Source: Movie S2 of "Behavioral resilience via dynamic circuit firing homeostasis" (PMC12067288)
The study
The authors weaken transmission from motor neurons to body wall muscles in Drosophila larvae, by genetic changes on the nerve or muscle side, and examine crawling and the activity of motor neurons and their inputs in intact animals.

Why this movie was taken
It is a low-magnification overview, used to view many body segments at once before imaging a few of them more closely. An intact third-instar larva lies dorsal side up in a narrow PDMS chamber (1 mm wide, 500 µm deep) under a coverslip, so it can make crawling movements while staying in place. SynapGCaMP6f, a calcium sensor located on the muscle side of the synapse, gets brighter when transmitter release lets calcium in through glutamate receptors. The gut and other organs give background autofluorescence. One greyscale widefield panel. Genotype, head direction and scale are not marked. In vivo imaging was generally at 20 frames per second; the movie's own timing is not stated.

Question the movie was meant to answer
Where and when along the body does the synaptic signal change, and how does the body move at those times?

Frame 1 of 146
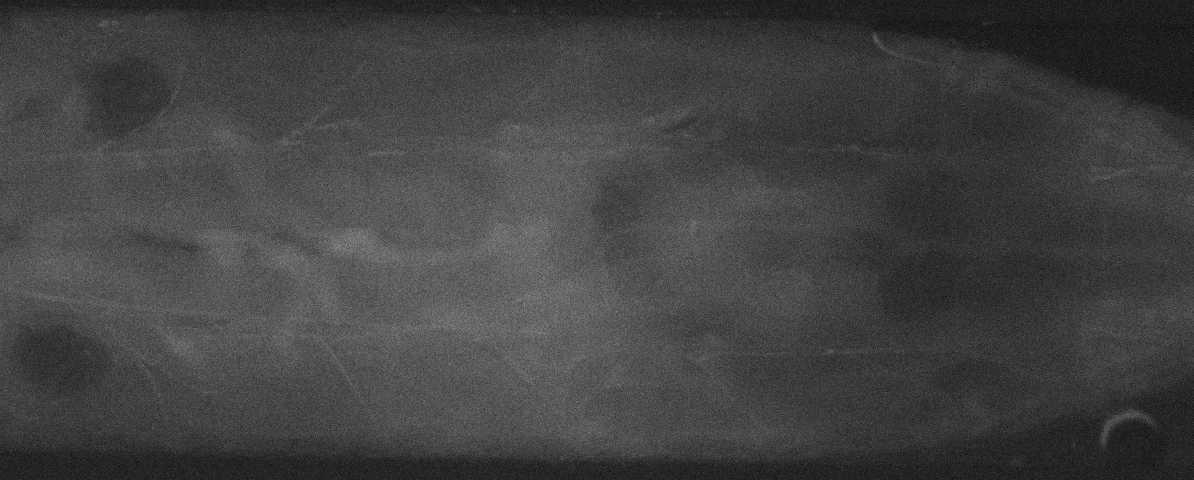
In a crawling Drosophila larva, motor neurons in the ventral nerve cord send axons to about thirty body wall muscles in each half-segment and release glutamate onto them. Receptors on the muscle side let in cations, including calcium, so SynapGCaMP6f should brighten at the neuromuscular junctions of whichever segment is being driven. In forward crawling, known from other work, motor drive and contraction travel together from tail to head, one segment after another; backward crawling reverses the order. The experiment weakens this synapse and asks whether the motor circuit compensates. This overview can show where transmission occurs and whether shortening accompanies it.

At this moment the larva appears to be between waves in most of the part we see. No segment stands out with a full band of bright junctions, although a few bright beads already sit on one flank of the segment that holds the paired dark ovals, so weak drive may be starting there. The body wall lies extended and smooth toward its tapering end, without an obvious contracted fold. The diffuse midline glow is probably gut autofluorescence rather than transmission. The two long, thin lines flanking the midline, with finer side branches, are probably the dorsal tracheal trunks, useful landmarks for segment movement. The dark ovals could be gonads, but I can't confirm that, and head direction remains open.

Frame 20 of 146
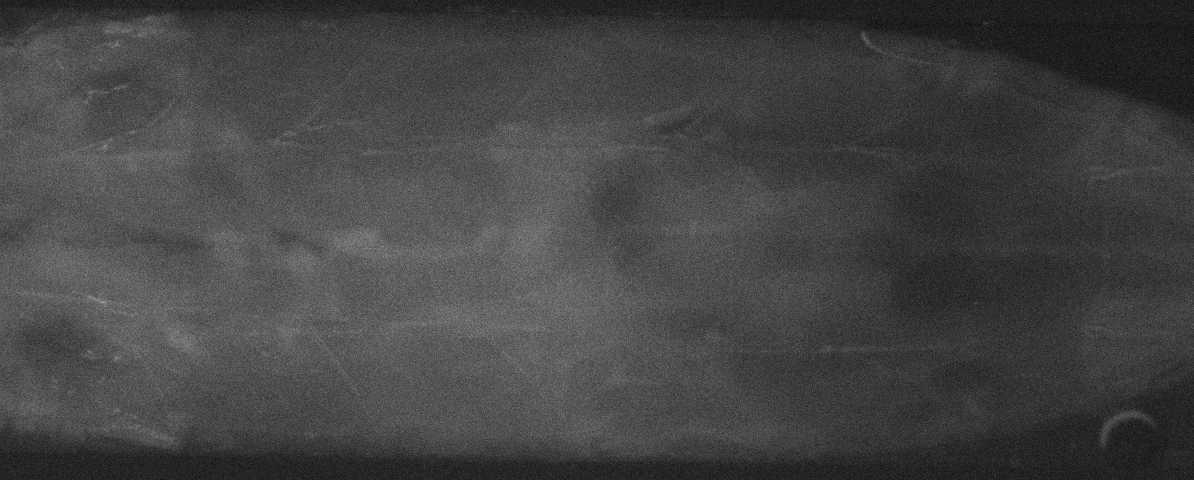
Motor neurons are now driving one segment at the edge of the view, away from the tapering end. SynapGCaMP6f brightens there in beaded streaks and short clusters on both sides of the midline, so left and right muscles are receiving glutamate together. The rise begins around frame 5, is clear by frame 11 and keeps building to frame 20. It stops at a straight transverse border, probably the segment boundary where muscles attach, and the next segment stays dim, so drive is still segmentally confined.

Some bright junctions lie across the dark ovals, as expected if body wall muscles overlie those organs. The fainter haze filling the segment is probably out-of-focus junctional signal, perhaps with sensor elsewhere in the muscle membrane.

The segment's leading border hardly moves, so synaptic calcium has risen before obvious shortening there. At its rear, however, the body outline starts to indent on both flanks from about frame 13, so contraction is probably already under way at the edge of the view. This may be a wave entering, but one active segment cannot show its direction.

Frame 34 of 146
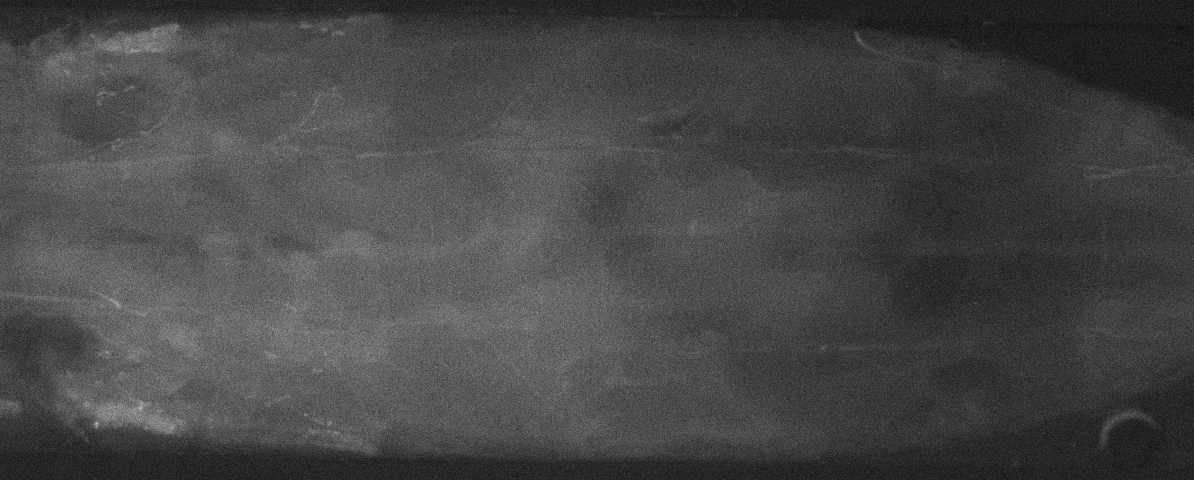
The motor wave is advancing toward the tapering end: motor neurons have recruited the next segment while the first is still being driven. In the first segment, SynapGCaMP6f climbs steadily, most strongly in the lateral muscles on both sides. From about frame 25, fainter beaded junctions appear in its neighbour, and by frame 34 that signal ends at a second transverse border, with no matching rise beyond it. This sequence supports the earlier guess of a wave entering the view. Behind the first segment, a lateral patch belonging to another segment slides into view on one flank by about frame 30, already lit, so drive probably reached that segment before the part we see. If the larva is crawling forward, the tapering end is the head, but the order alone cannot prove that.

The overlap suggests that central circuits start one segment's motor pool before the previous one falls silent, as known from other larval recordings. Shortening is now clearer behind: the notch in the outline moves inward with the first segment's rear edge and the dark ovals shift slightly, while the newly recruited segment stays extended. Synaptic drive therefore still leads obvious contraction there.

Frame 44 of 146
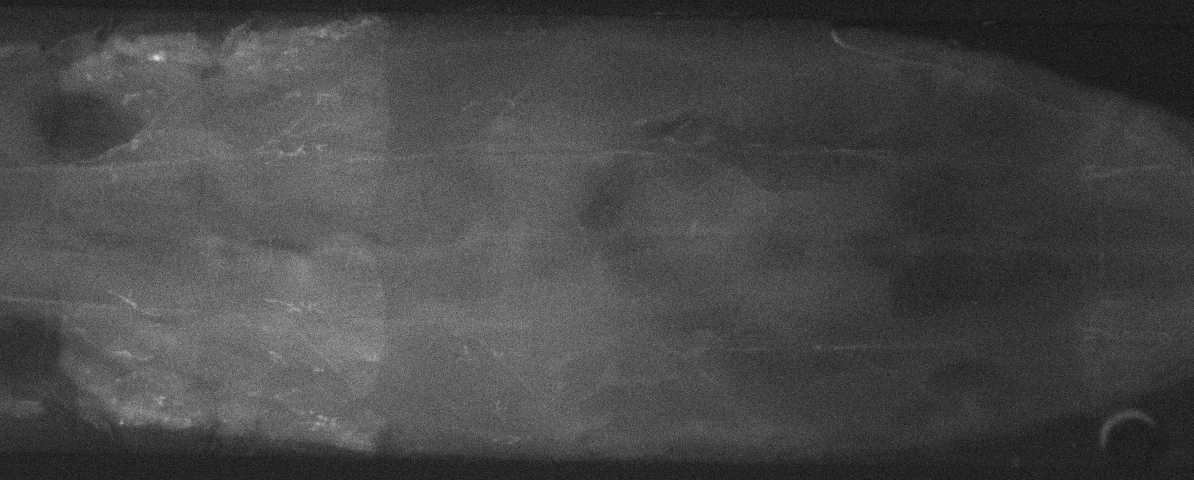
The wave has fully engaged the second segment: its motor neurons are driving left and right muscles strongly, and SynapGCaMP6f now lights beaded junctions across the dorsal and lateral body wall, ending sharply at the next segment border. Just beyond that border, a few faint junctions appear by frame 44, so drive is probably starting in a third segment. The first segment remains bright, which may reflect continuing release or slow sensor decay.

Movement is now clearer behind the front. The outline notches inward on both sides where the two active segments meet, and the rear edge of the first segment moves toward the tapering end while the leading border hardly shifts, as expected if muscles there are shortening.

Junctions over one dark oval move with the body wall toward the tapering end, while the oval moves the other way. This supports the muscles overlying an internal organ, probably displaced by contraction and body fluid pressure.

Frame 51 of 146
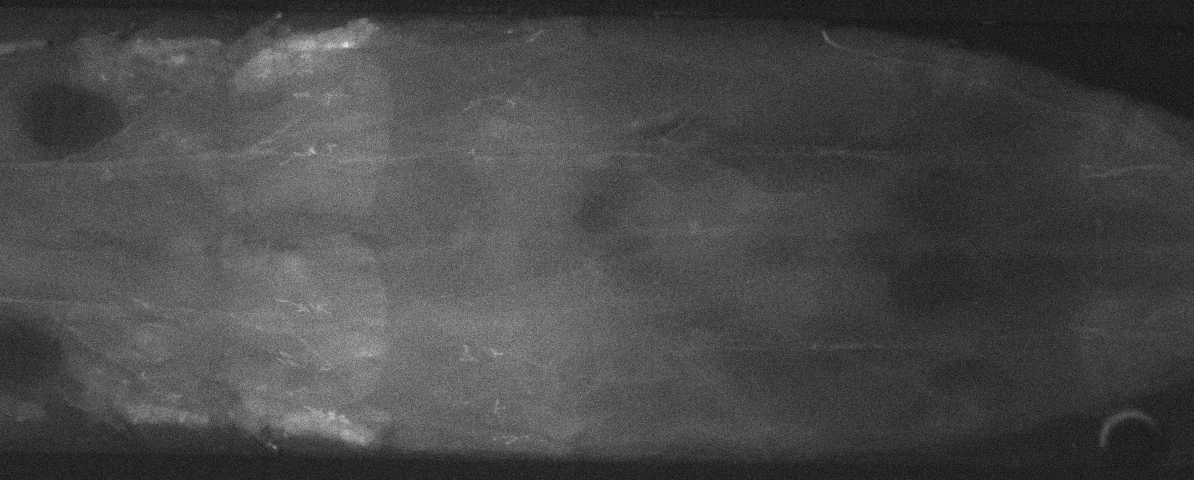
Motor drive is now handing over from the first segment to the third, with the second near its strongest activation so far. In the first segment, SynapGCaMP6f fades across the dorsal junctions and surrounding haze, though lateral patches remain, so glutamate release there is probably falling. In the second, the lateral muscles brighten strongly on both sides. The third segment's beaded dorsal and lateral junctions become clearer and end near another faint transverse border, confirming the recruitment suspected at frame 44.

Shortening follows this handover. The first segment's rear edge keeps moving toward the tapering end, and the border between the first two segments shifts the same way while the second segment's leading border stays nearly fixed. The second segment is therefore compressing while the third remains extended. The first segment stays short as its signal declines, so contraction appears to outlast peak synaptic calcium, probably because muscle force decays slowly or neighbouring segments hold it compressed.

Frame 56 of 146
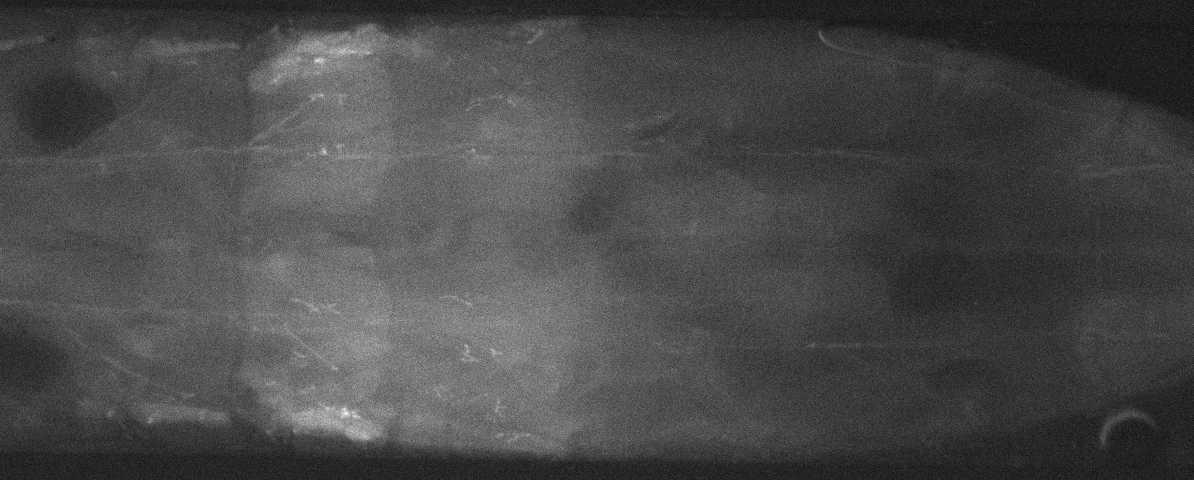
Motor drive has largely left the first segment and now spans the second and third. In the first, SynapGCaMP6f loses almost all its dorsal junction signal and haze, leaving only lateral streaks, so glutamate release has probably fallen close to rest and the sensor is clearing. The second stays strongly lit, especially in its lateral muscles. In the third, haze and beaded junctions strengthen on both sides up to a clearer transverse border, and no junctions rise convincingly beyond it.

The second segment keeps shortening: its rear border advances toward the tapering end faster than its leading border, which has only begun to creep forward. The third still shows no fold. The first may be starting to re-lengthen as its neighbour pulls its front border forward, which would fit relaxation behind the wave, though its rear edge is hard to follow.

Thin oblique lines, mirrored across the midline, sharpen in the second segment. They could be tracheal branches coming into focus, so I wouldn't count them as release.

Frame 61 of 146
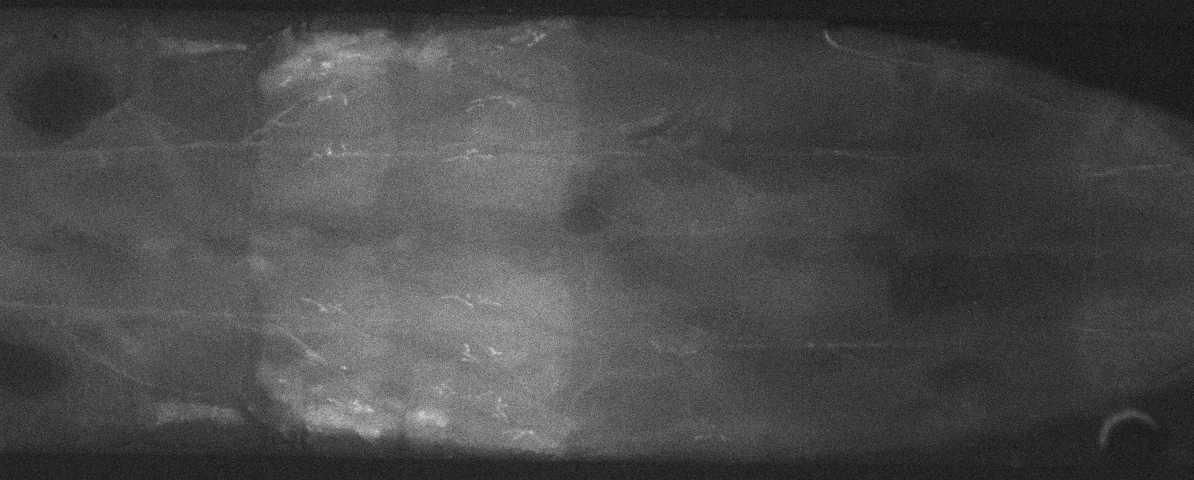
Motor drive is shifting its weight from the second segment to the third. In the third, SynapGCaMP6f haze climbs to match or exceed the second's across the dorsal muscles, and new lateral patches brighten on both sides just ahead of the border between them. Dorsal junctions there had lit earlier, so the lateral muscles seem to brighten later, as they did in the second segment. That could reflect staggered recruitment of motor neurons, or simply muscle turning into view as the wall deforms.

The second segment's lateral signal stops climbing and its brightest spots dim slightly, suggesting its release is just past peak. It still shortens: its rear border creeps toward the tapering end more than its front border does. The third's leading border stays nearly still, so that segment is probably only beginning to be compressed from behind.

Beyond that border, a few very faint beaded junctions appear by frame 61, possibly the first drive in a fourth segment, though barely above noise.

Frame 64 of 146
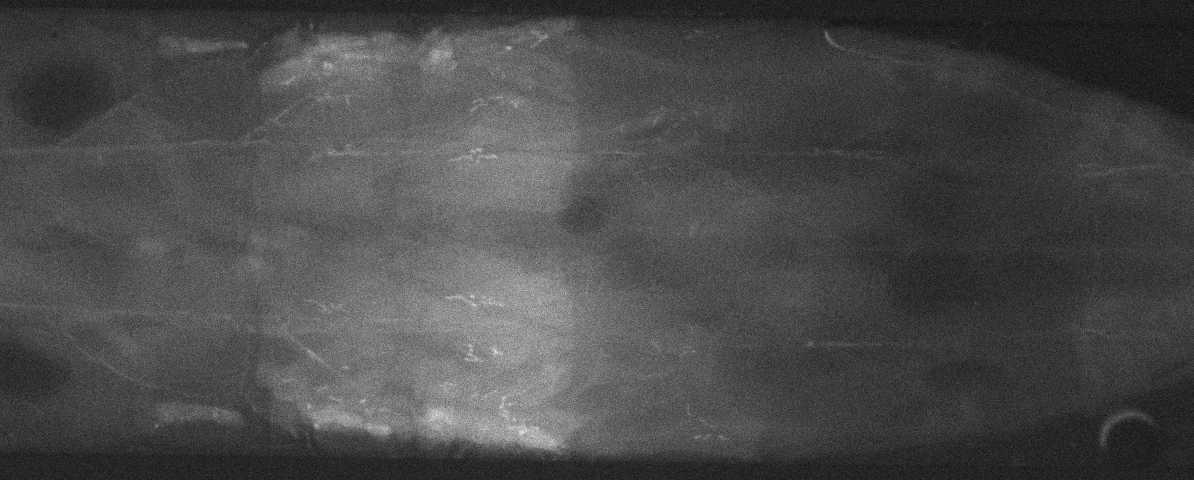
Motor drive in the second segment is now falling while the third becomes the most strongly driven. The second segment's dorsal junctions and haze fade on both sides, so glutamate release there is probably declining, although its lateral muscles stay bright. The third segment's dorsal junctions stay sharp, and SynapGCaMP6f rises in its lateral muscles, most clearly on one side near the leading border. As in the first segment, lateral signal outlasts dorsal signal, which fits either later lateral recruitment or slower clearing.

Shortening is following into the third segment: the border it shares with the second moves toward the tapering end while its leading border barely shifts. The second segment's rear border moves less than that shared border, so its own shortening has probably stalled or begun to reverse.

Beyond the leading border, small beaded junctions become clearer, especially laterally on one side. This strengthens the case for early drive in a fourth segment, though it remains weak.

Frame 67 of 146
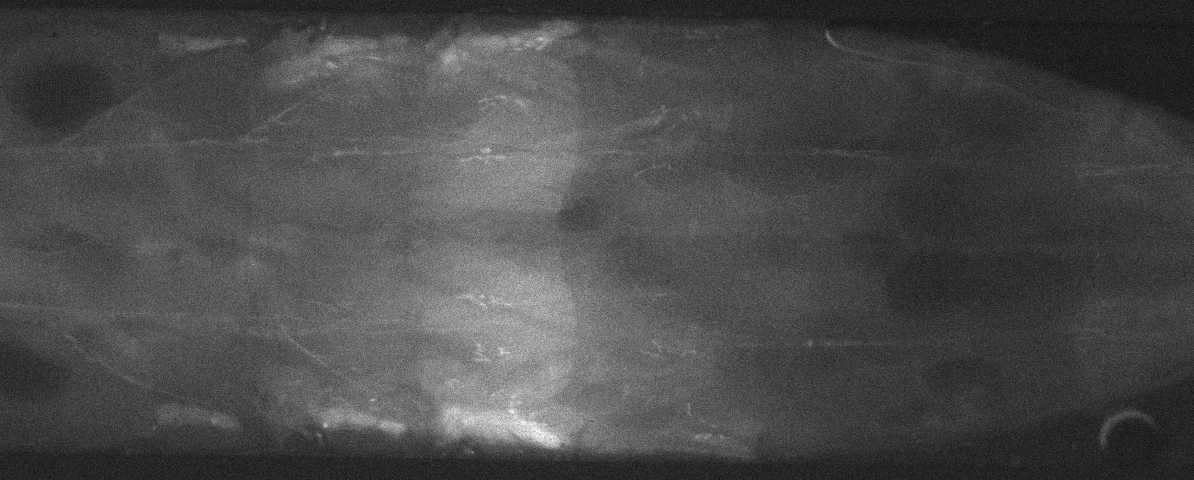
Motor drive has now left most of the second segment's dorsal muscles, so the third carries the wave almost alone. The second segment's dorsal SynapGCaMP6f signal falls steadily over these three frames, leaving only traces of its beaded junctions. Its lateral muscles dim more slowly, the same order of clearing as in the first segment. In the third segment dorsal signal holds while lateral muscles brighten on both sides, so release there is probably still building laterally.

The fourth segment's motor neurons are now more convincingly active: dorsal junctions sharpen on one side, and a lateral patch brightens on the other, ending at a faint transverse border. The signal is still weak, but its segmental limit strengthens the case for early recruitment.

The third segment keeps shortening from behind. Its rear border and dorsal junctions creep toward the tapering end while its leading border stays nearly fixed. The second segment's rear border hardly moves, so that segment is probably beginning to lengthen as its drive falls.

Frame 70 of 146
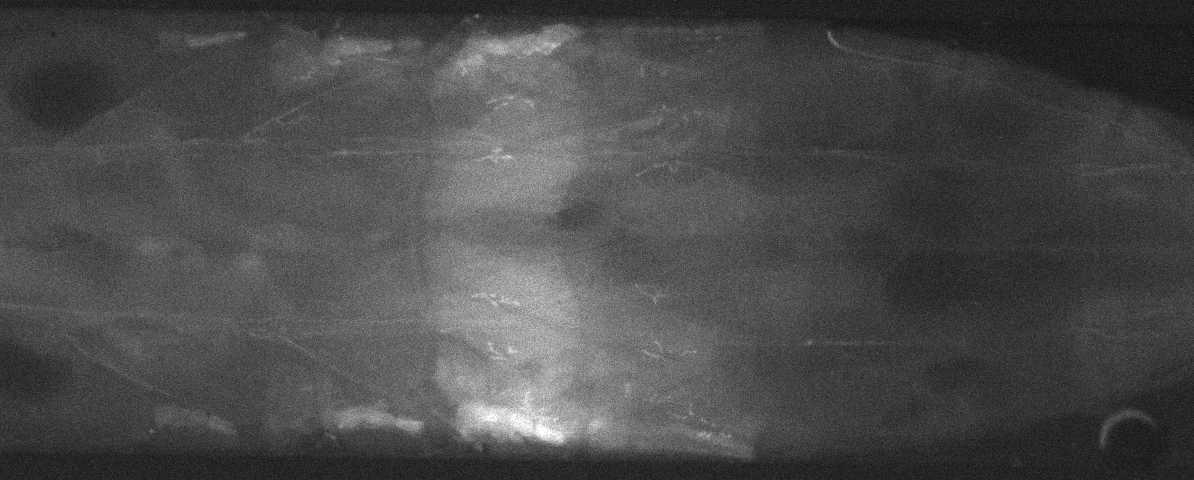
Motor neurons are now driving the third segment near its peak while strengthening their drive to the fourth. The third segment's dorsal SynapGCaMP6f haze and its lateral signal on one side still rise slightly, and its dorsal junctions stay sharp. In the fourth, branched dorsal junctions become distinct on both sides and a small lateral patch brightens just ahead of the shared border. These changes build steadily, so I now read the earlier weak signal as real synaptic recruitment, though the fourth segment's haze remains low.

The third segment shortens noticeably: its rear border, dorsal junctions and lateral muscles advance toward the tapering end while its leading border stays nearly fixed. A thin dark crease sharpens along the rear border, probably body wall beginning to fold.

The second segment's remaining lateral signal dims, especially on one side, and is carried forward with the shared border. Its rear landmarks barely move, which supports passive re-lengthening as its drive fades and its neighbour pulls.

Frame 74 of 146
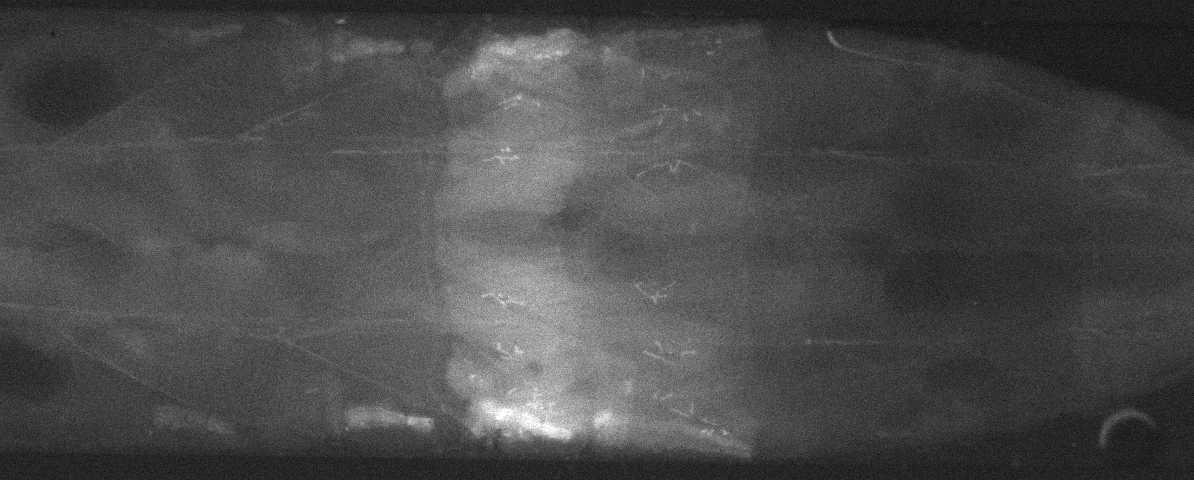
Motor drive is building across the fourth segment while the third passes its peak dorsally. In the fourth, SynapGCaMP6f haze now rises on both sides up to a clear transverse border, branched dorsal junctions sharpen, and the lateral patch just ahead of the shared border brightens. This settles the earlier doubt: the whole segment's motor pool is probably being engaged, not just a few terminals. Beyond that border I see no convincing rise.

In the third segment, dorsal haze eases slightly and the lateral signal on one side dims, while the other side stays bright. Release there is probably levelling off or starting to fall.

The third segment keeps shortening: its rear border and dorsal junctions advance toward the tapering end, while the fourth's junctions barely move. The fourth is therefore driven but still extended. Behind, the second segment's fading lateral muscles are carried forward while the first segment's lateral streaks stay nearly in place, strengthening the case that the second is re-lengthening.

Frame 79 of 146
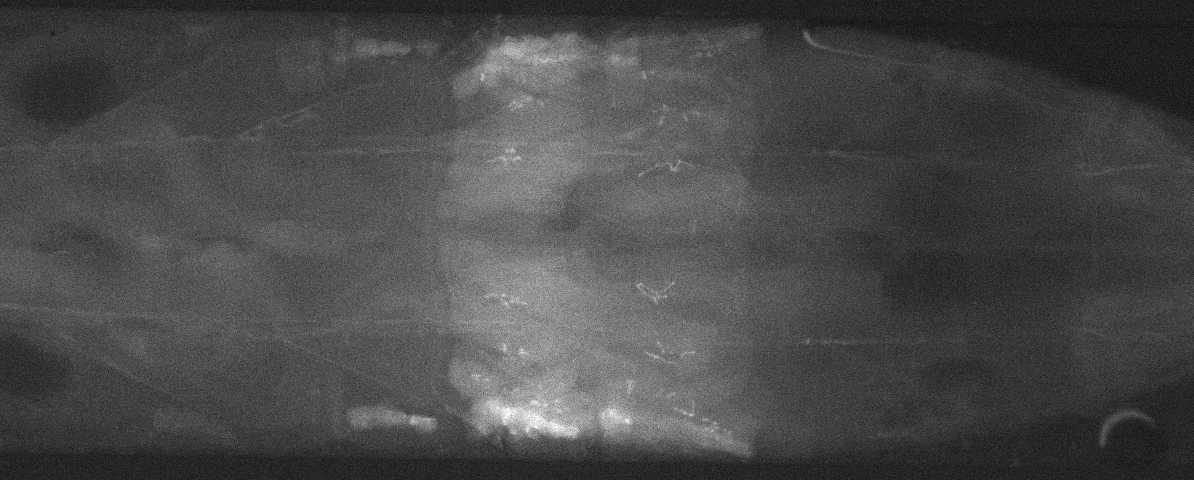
Motor drive is now handing over from the third segment to the fourth. In the third, dorsal SynapGCaMP6f haze falls on both sides and the lateral muscles begin to dim, so glutamate release there is probably past its peak. In the fourth, haze climbs toward the third's level and lateral patches brighten on both sides just ahead of the shared border, repeating the late lateral brightening of earlier segments. The front still stops at the fourth's leading border, with no convincing rise beyond.

The third segment's shortening continues but slowly: its rear border and dorsal junctions creep only slightly toward the tapering end, while the fourth's junctions stay almost in place. The fourth therefore remains extended despite clear synaptic drive, the same lag seen before.

Behind, the first segment's lateral streaks fade further, while the second's last lateral signal persists mainly on one side. That asymmetry could reflect body tilt or focus rather than unequal release.

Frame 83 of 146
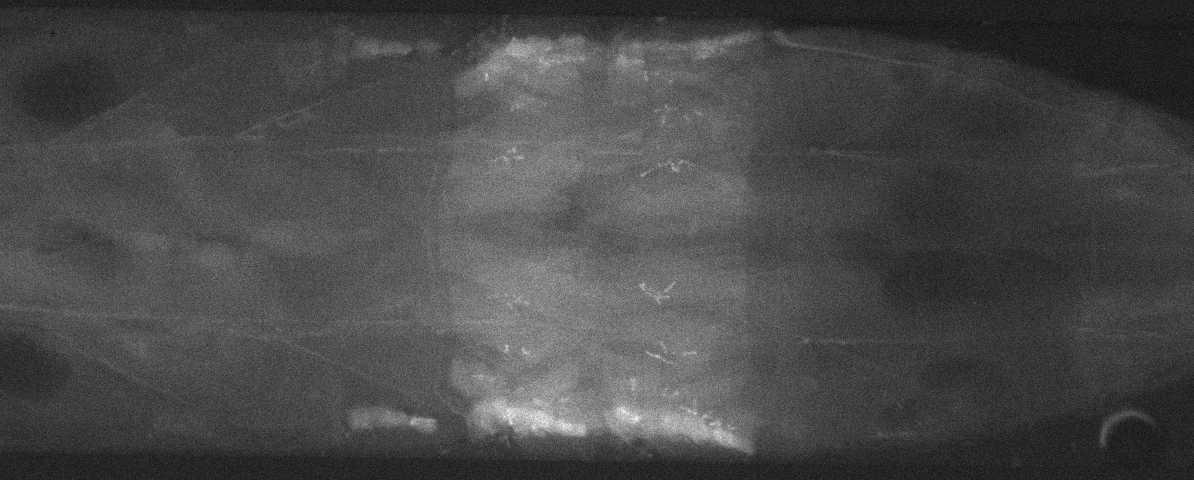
The fourth segment has now taken over as the most evenly driven part of the wave, while drive to the third keeps falling. In the third segment, SynapGCaMP6f haze drops until it roughly matches the fourth's, and the dorsal junctions fade, some nearly into the background by frame 83, so glutamate release onto those muscles has probably dropped well below its peak. In the fourth, the dorsal junctions hold steady while the lateral muscles brighten on both sides along most of the segment's length, the same dorsal-then-lateral order seen behind.

Movement nearly pauses. The third segment's rear border and the fourth's junctions hardly shift, so the fourth stays extended despite strong synaptic drive, and falling signal in the third has not yet brought obvious re-lengthening.

The front still stops at the fourth segment's leading border, with no convincing junctions beyond. A fifth segment may simply be recruited later; it is too early to say that the wave is stalling.

